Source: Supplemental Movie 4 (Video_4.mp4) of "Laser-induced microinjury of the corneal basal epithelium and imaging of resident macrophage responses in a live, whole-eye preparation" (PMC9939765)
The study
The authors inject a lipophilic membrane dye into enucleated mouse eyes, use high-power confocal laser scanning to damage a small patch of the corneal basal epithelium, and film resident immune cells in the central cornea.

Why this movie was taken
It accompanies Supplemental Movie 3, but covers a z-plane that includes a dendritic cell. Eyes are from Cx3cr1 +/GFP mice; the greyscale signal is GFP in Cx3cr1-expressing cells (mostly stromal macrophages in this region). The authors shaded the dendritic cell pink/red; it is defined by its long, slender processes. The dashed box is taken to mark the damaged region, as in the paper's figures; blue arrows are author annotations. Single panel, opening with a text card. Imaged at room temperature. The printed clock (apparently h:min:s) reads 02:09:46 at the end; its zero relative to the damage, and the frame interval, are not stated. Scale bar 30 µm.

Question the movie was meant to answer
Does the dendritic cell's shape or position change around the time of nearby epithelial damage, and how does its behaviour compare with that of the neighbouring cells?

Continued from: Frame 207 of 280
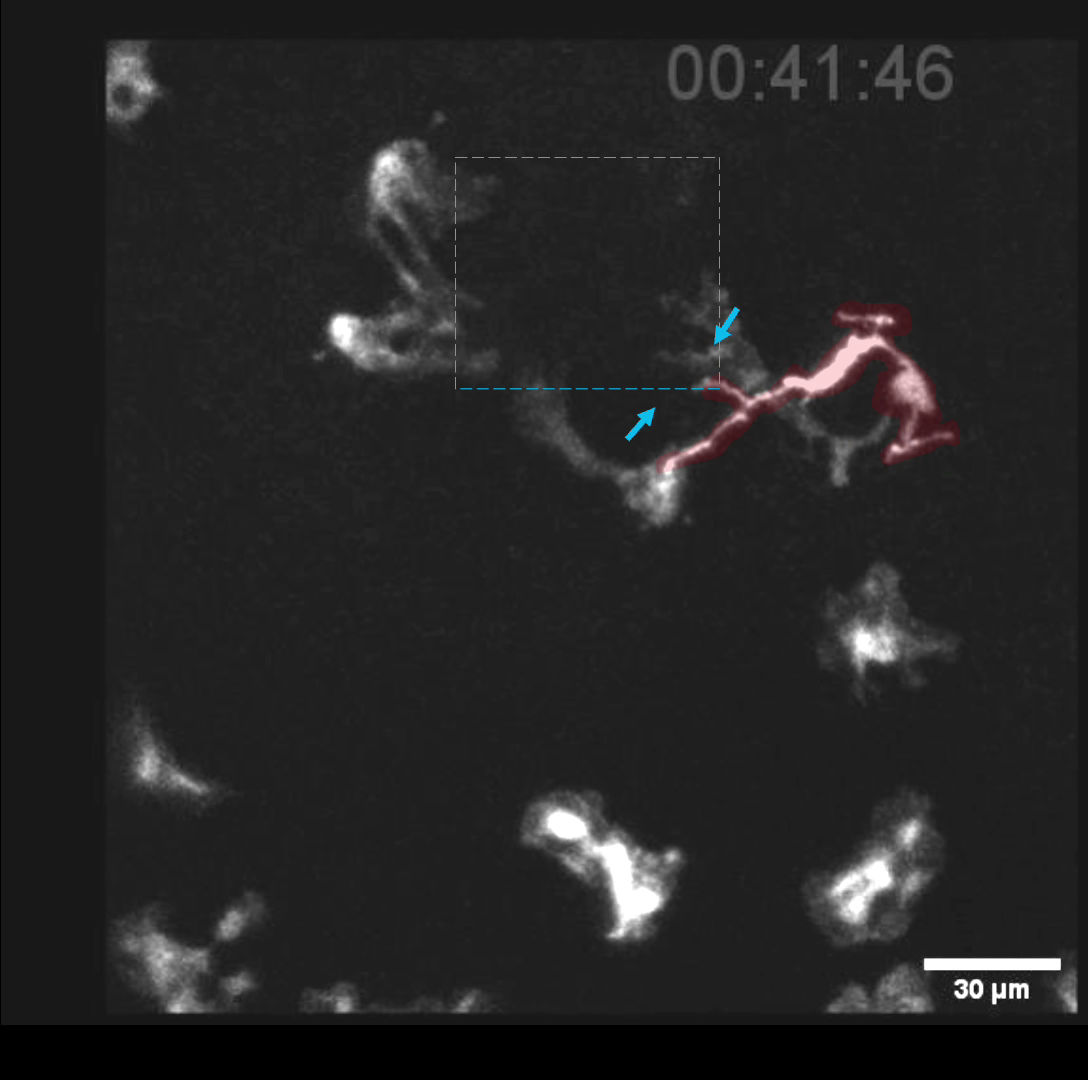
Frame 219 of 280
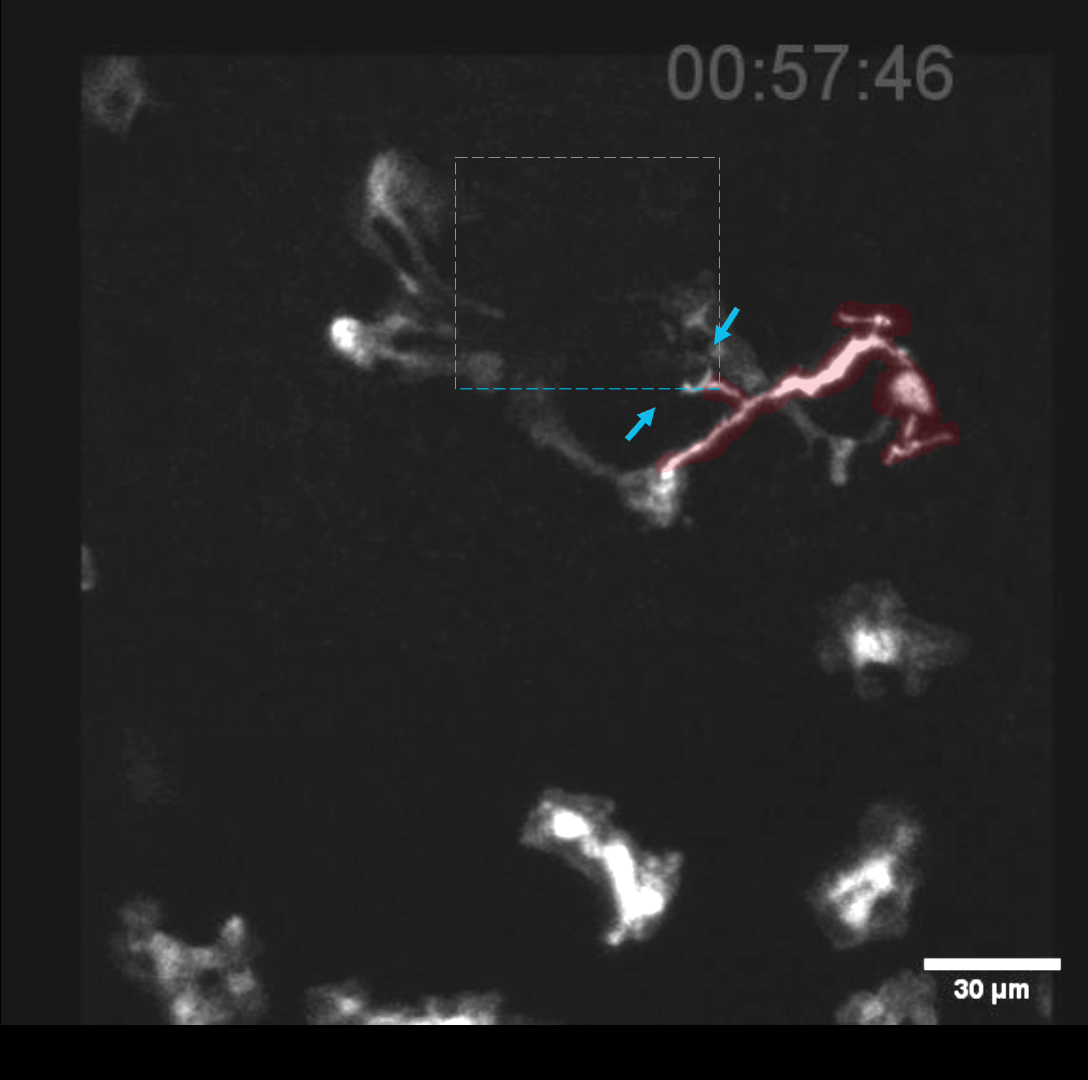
The dendritic cell renews its reach at the zone's corner. Its side branch brightens and forks again between about 50 and 58 minutes, with one prong a few micrometres farther along the border and the other angled into the zone. The branch has therefore paused and resumed, probably through local actin-driven protrusion, although refocusing could contribute and images now come 8 minutes apart. The cell's outline stays put, but its thick body begins to slim at the end away from the zone.

The neighbouring macrophage stays across the border but reorganises its front, losing its lower fingers while the upper ones persist near the new prongs. On the opposite flank, one cell trades a broad extension for a thin process reaching about 10 µm inside, while another's arm ends in a rounded knob near the fan of the cell at the long process's end. Contact there is unproven.

A distant cell fades almost completely without visibly moving away, and another dims on the same side, so focal drift is likelier than departure.

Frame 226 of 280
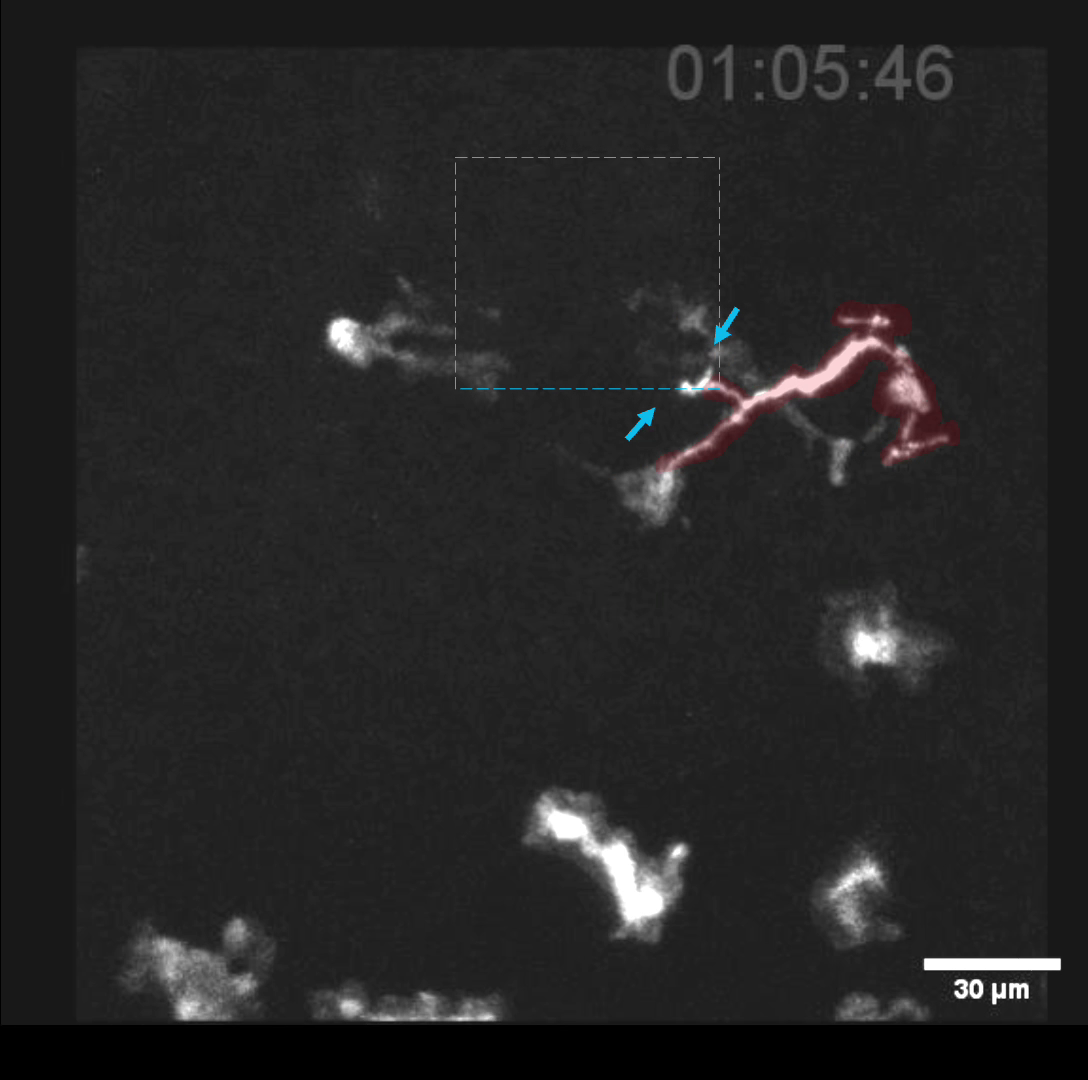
The dendritic cell keeps its renewed foothold at the zone's corner for another 8 minutes. Both prongs persist, and the one along the border brightens and thickens at its tip without clearly gaining length. The base of the fork thickens too, as the far end of the body slims slightly further, so the cell may be feeding cytoplasm toward this branch rather than simply holding it, although a tip shifting in depth could also brighten.

The neighbouring macrophage stays engaged, its faint upper fingers now reaching roughly 20 µm inside the zone. The macrophage at the long process's end has lost almost its whole fan-bearing arm from view, leaving a thin, tapering stub. This could be retraction, but the upper opposite-flank cell and a distant cell beyond it are almost lost from view in the same interval. Another distant cell dims and loses its zone-facing lobe with them, so a changing focal plane is likelier than separate withdrawals.

Away from the zone, one macrophage that stays bright narrows a broad lobe into a knobbed process, so local remodelling probably continues there without a common direction.

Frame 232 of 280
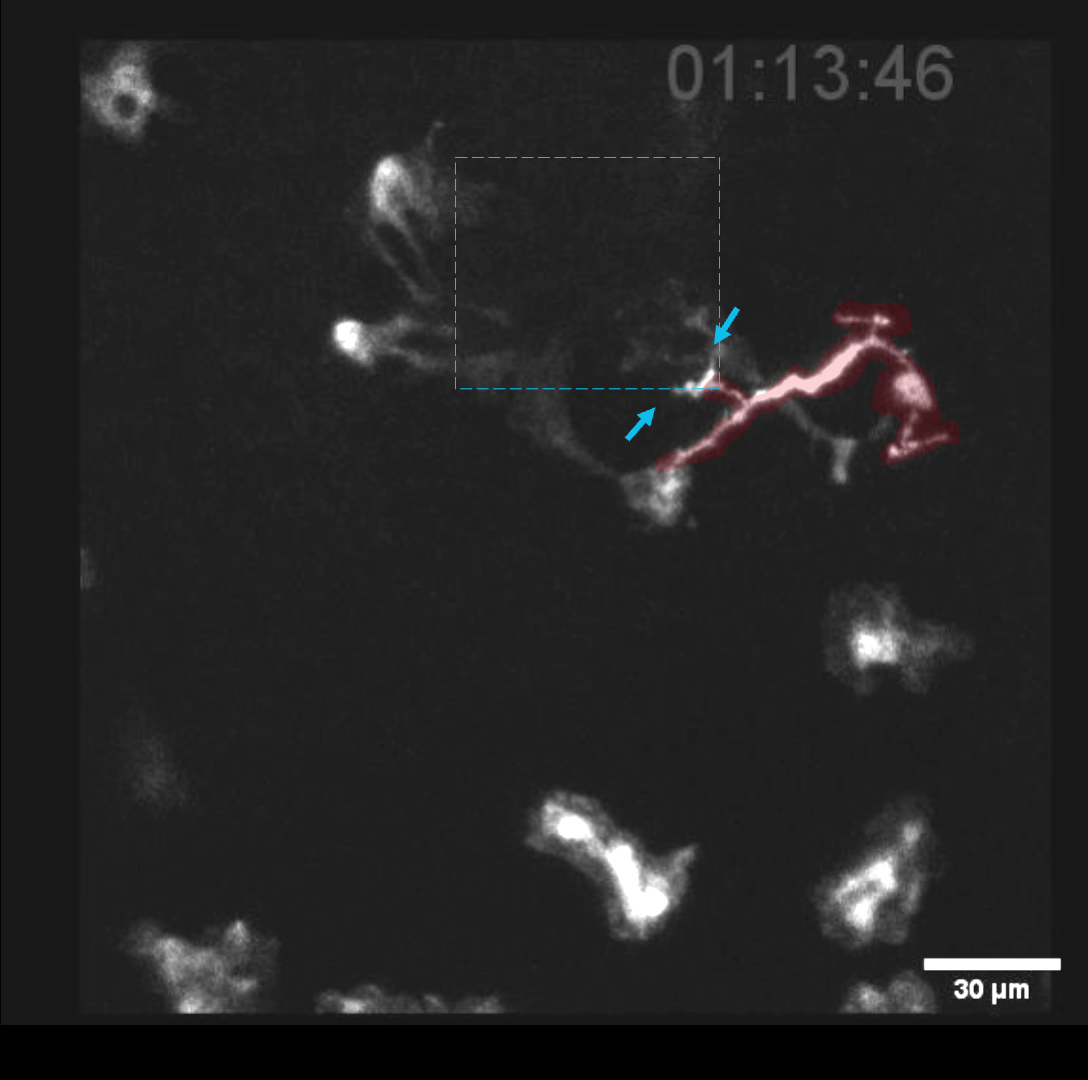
The dendritic cell keeps its foothold at the zone's corner. The prong along the border tapers and reaches perhaps 1-2 µm farther, the inner prong persists, and the long process stays put. The far end of its thick body continues to slim, so the response remains a slow, local remodelling centred on one branch.

The macrophages had not withdrawn: the upper opposite-flank cell, the distant cell beyond it and the fan of the cell at the long process's end all reappear together, which supports changing focus as the cause of their loss. The recovered fan still crosses the near border and meets or overlaps the lower opposite-flank cell's arm, so macrophages probably remained engaged from several sides. The neighbour's faint fingers also stay inside the zone, now reaching some 22 µm.

Far from the zone, one cell's knobbed process sharpens to a point, probably ongoing local remodelling. Another regains its zone-facing lobe while its whole body fills out, again as expected from returning focus.

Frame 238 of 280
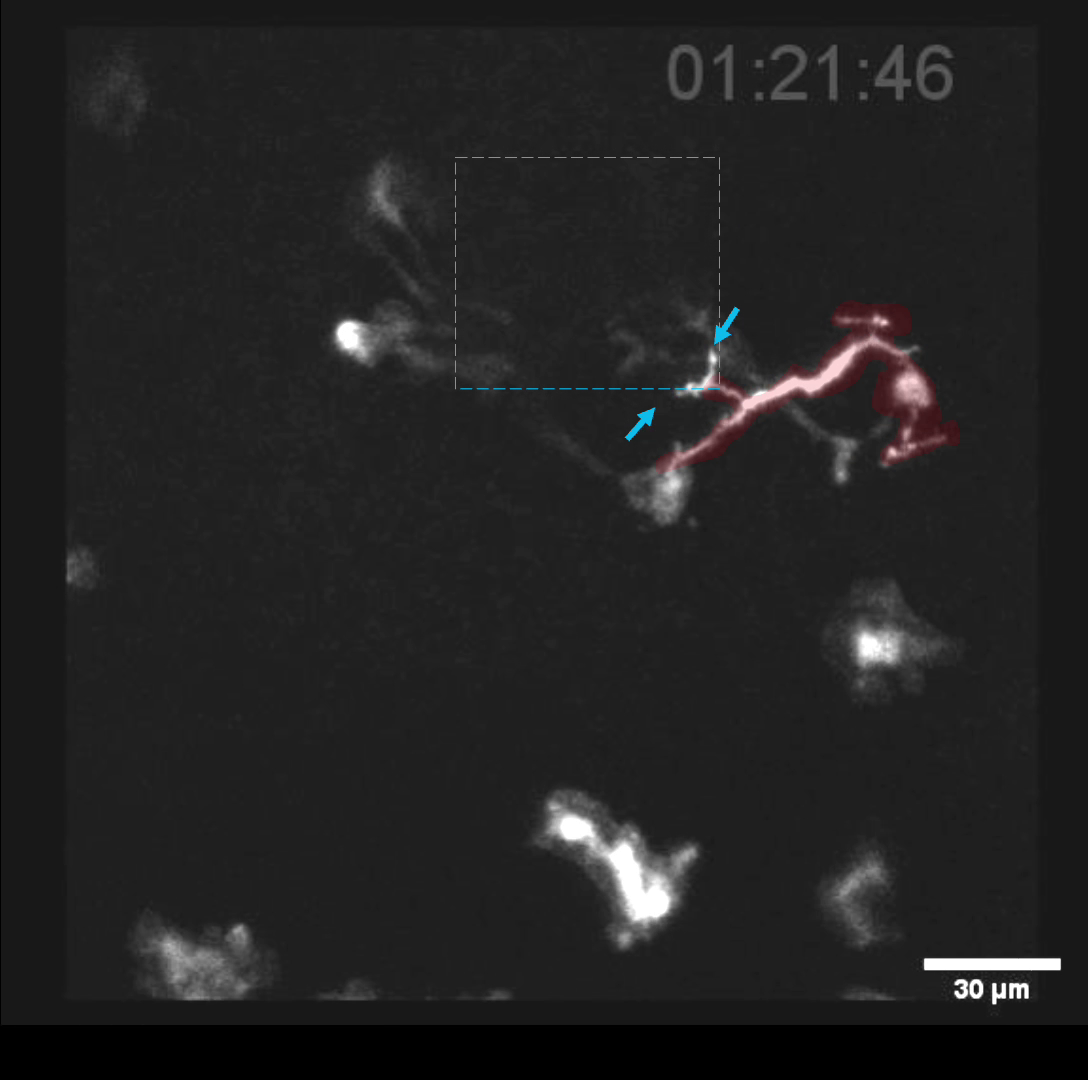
The dendritic cell now drives its inner prong farther into the zone: the bright part of that prong lengthens by about 3-4 µm along the side border, up to the arrow, while the other prong holds its place on the adjacent border. Both arise from the same side branch, whose fork has thickened to about 3.6 µm while the far end of the body has slimmed. The cell is probably building actin-driven protrusions locally and shifting cytoplasm toward them rather than migrating. A faint strand already lay along part of this path, so some of the gain may be brightening. A short spur also appears near the end of the long process, but the macrophage there could own it.

The neighbouring macrophage's thin, branched fingers now extend roughly 24 µm into the zone. The fan of the macrophage at the long process's end fades again, together with the upper opposite-flank cell and two distant cells, so focus change remains likelier than coordinated withdrawal. The dendritic prongs brighten against this trend. Far from the zone, one macrophage's pointed process turns blunt, consistent with continuing local remodelling.

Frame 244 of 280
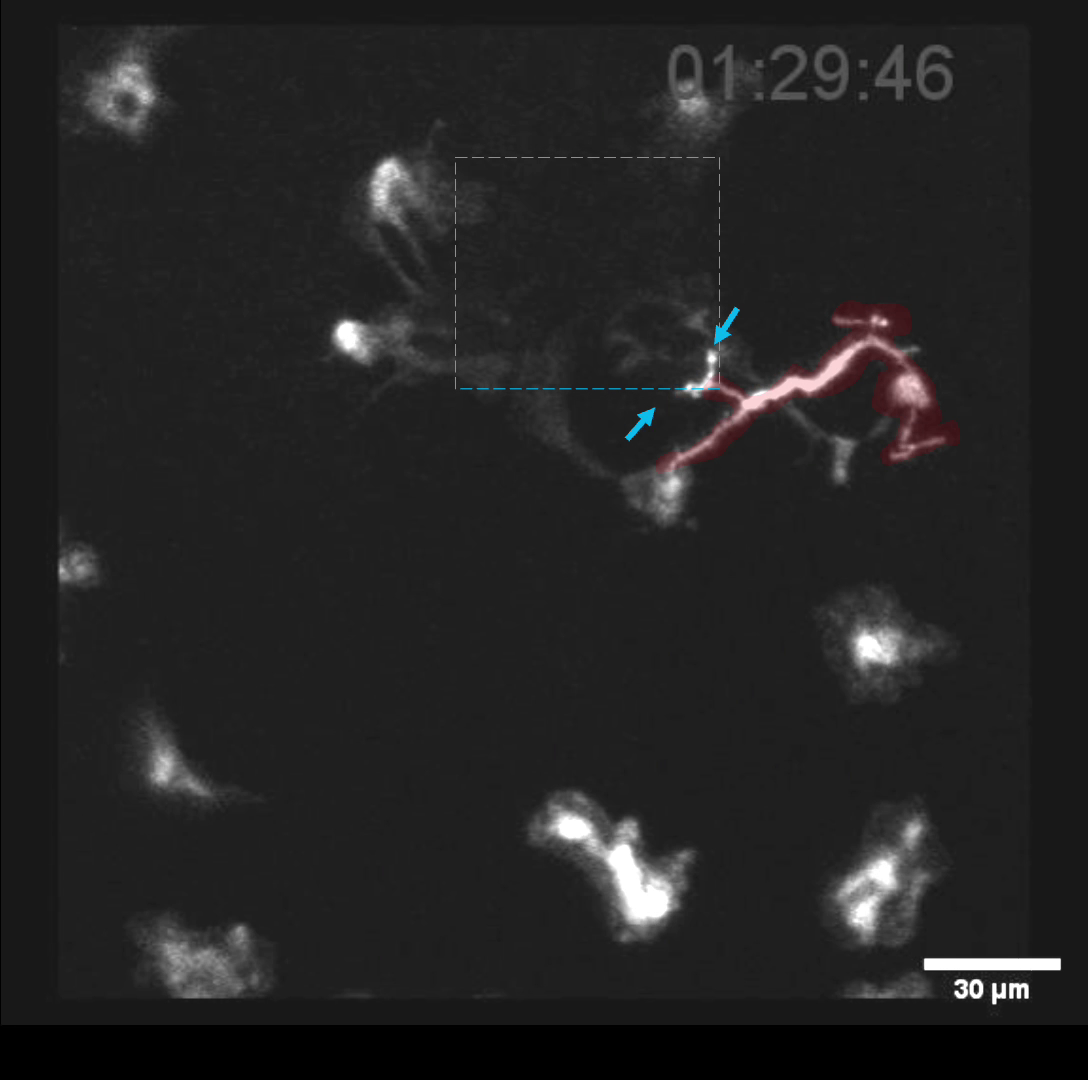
The dendritic cell consolidates at its tips while its bulk gathers behind them. The inner prong keeps the length it had gained and now ends in a bright knob at the arrow, while the border prong holds or shortens by about 1-2 µm, so actin-driven growth has probably paused. The fork they share thickens to about 4 µm and the far end of the body slims to about 2 µm, against about 5 µm at the start. The cell's outline stays anchored, so cytoplasm is probably moving along it toward the zone. The short spur near the end of the long process is gone, so I cannot count it as a lasting extension of either cell.

The macrophage fan returns, crossing the near border to meet or overlap the opposite-flank cell's arm. The upper flank cell and several distant cells brighten with it, again favouring refocusing over synchronous regrowth. The neighbour's fingers remain inside the zone, now joined by a faint arc.

Far from the zone, a macrophage that stayed bright throughout enlarges a zone-facing bump, draws in a knob at its opposite end and thins a side projection. This is probably real local remodelling without translocation.

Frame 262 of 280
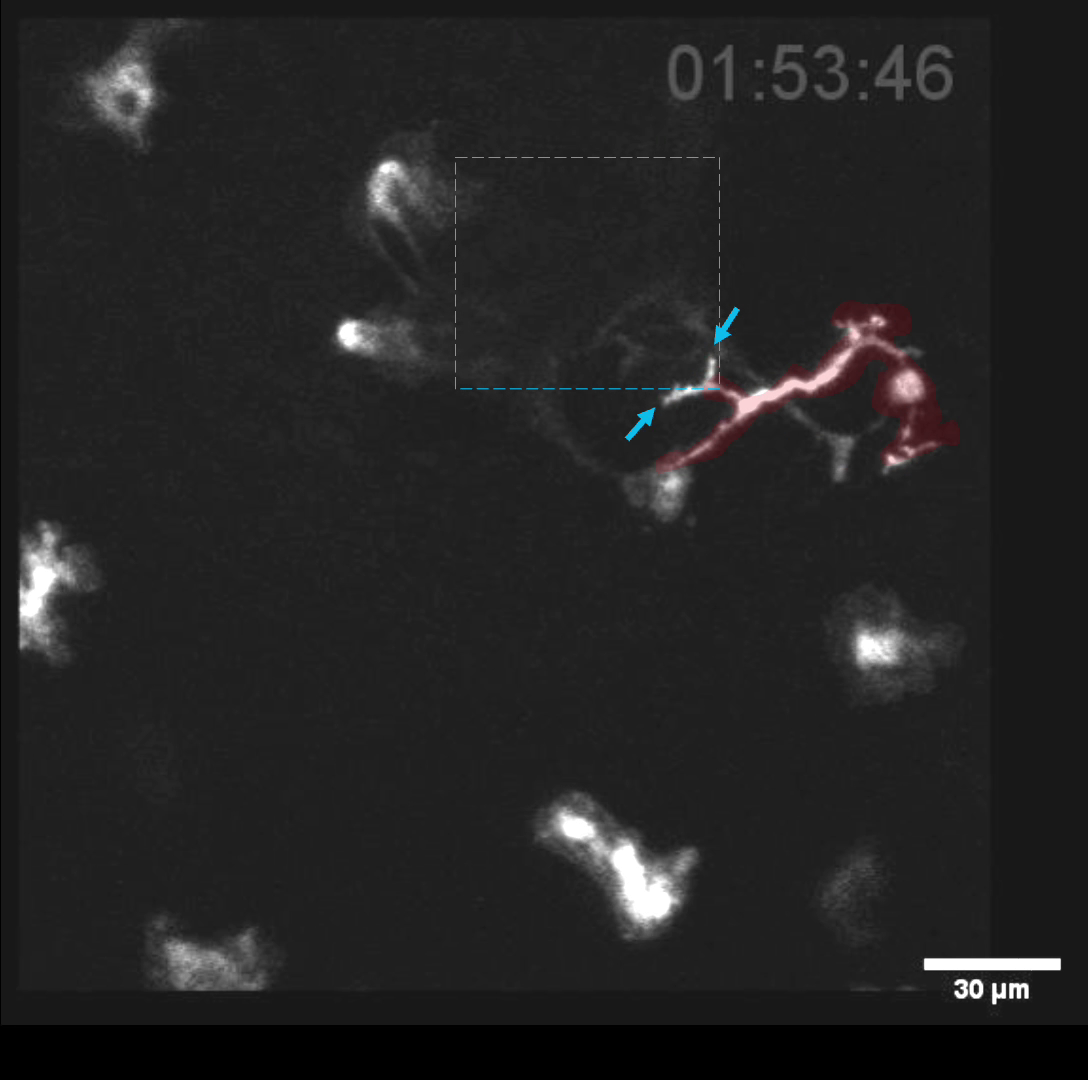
The dendritic cell shifts its growth from the inner prong to its partner. The border prong lengthens stepwise over 24 minutes, by about 4 µm, reaching its arrow, while the inner prong keeps most of its length but loses its bright terminal knob. The shared fork stays thick and the body stays slim without moving its outline, so actin-driven protrusion probably alternates between tips supplied by the same cytoplasm. Short extensions also appear on two branches facing away from the zone, so some of this may be general sampling, although the two prongs near damage persist longest.

The sheet-like macrophage's fingers thin while the faint arc becomes a longer curve inside the zone. In the companion plane the arc and fingers form one branched network joined to the strand from the forked tail, so the arc is probably this macrophage's spreading edge. The opposing macrophage fan and several distant cells dim together, and some briefly return, again pointing to focus. Another cell at the field's edge is partly revealed by realignment rather than arriving. Far from the zone, the steadily bright macrophage withdraws its zone-facing bump, so that extension was transient remodelling.

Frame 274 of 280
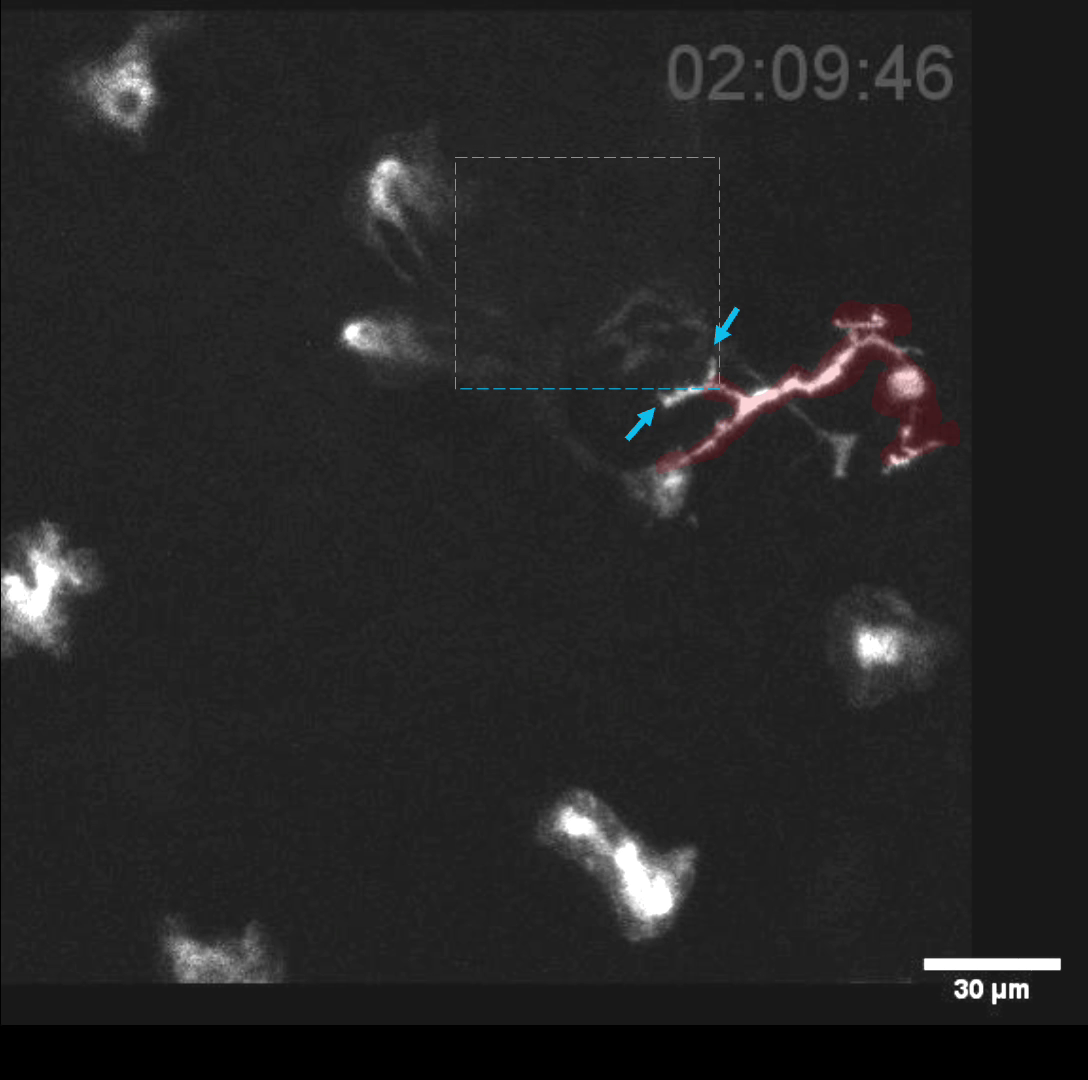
The dendritic cell ends the recording holding its ground: the border prong still reaches its arrow, the inner prong persists but dims, and the long process stays in place. Over about two hours the border tip has advanced about 11 µm and the cell's bulk has shifted from the far end of the body toward the fork, without the cell as a whole migrating, probably through local actin turnover. That branch touched the zone at the start, and the paper's undamaged movies show macrophages, not a clear counterpart to this slender cell. The movie supports a local response without proving that injury caused it.

The sheet-like macrophage remains the more mobile partner. Its front in the zone resolves into separate lobes and fingers rather than a smooth wrapping edge. The strand to its forked tail straightens and thins. The side arm joining that tail to the rounded bulb in the dendritic shading also disappears from view over roughly 7 µm, leaving only a trace in the companion plane. This is probably thinning under tension as the front pulls away.

Three distant cells brighten together at 2:01:46 and vanish by 2:09:46, consistent with focus change. The macrophage fan stays faint, so its withdrawal cannot be judged.

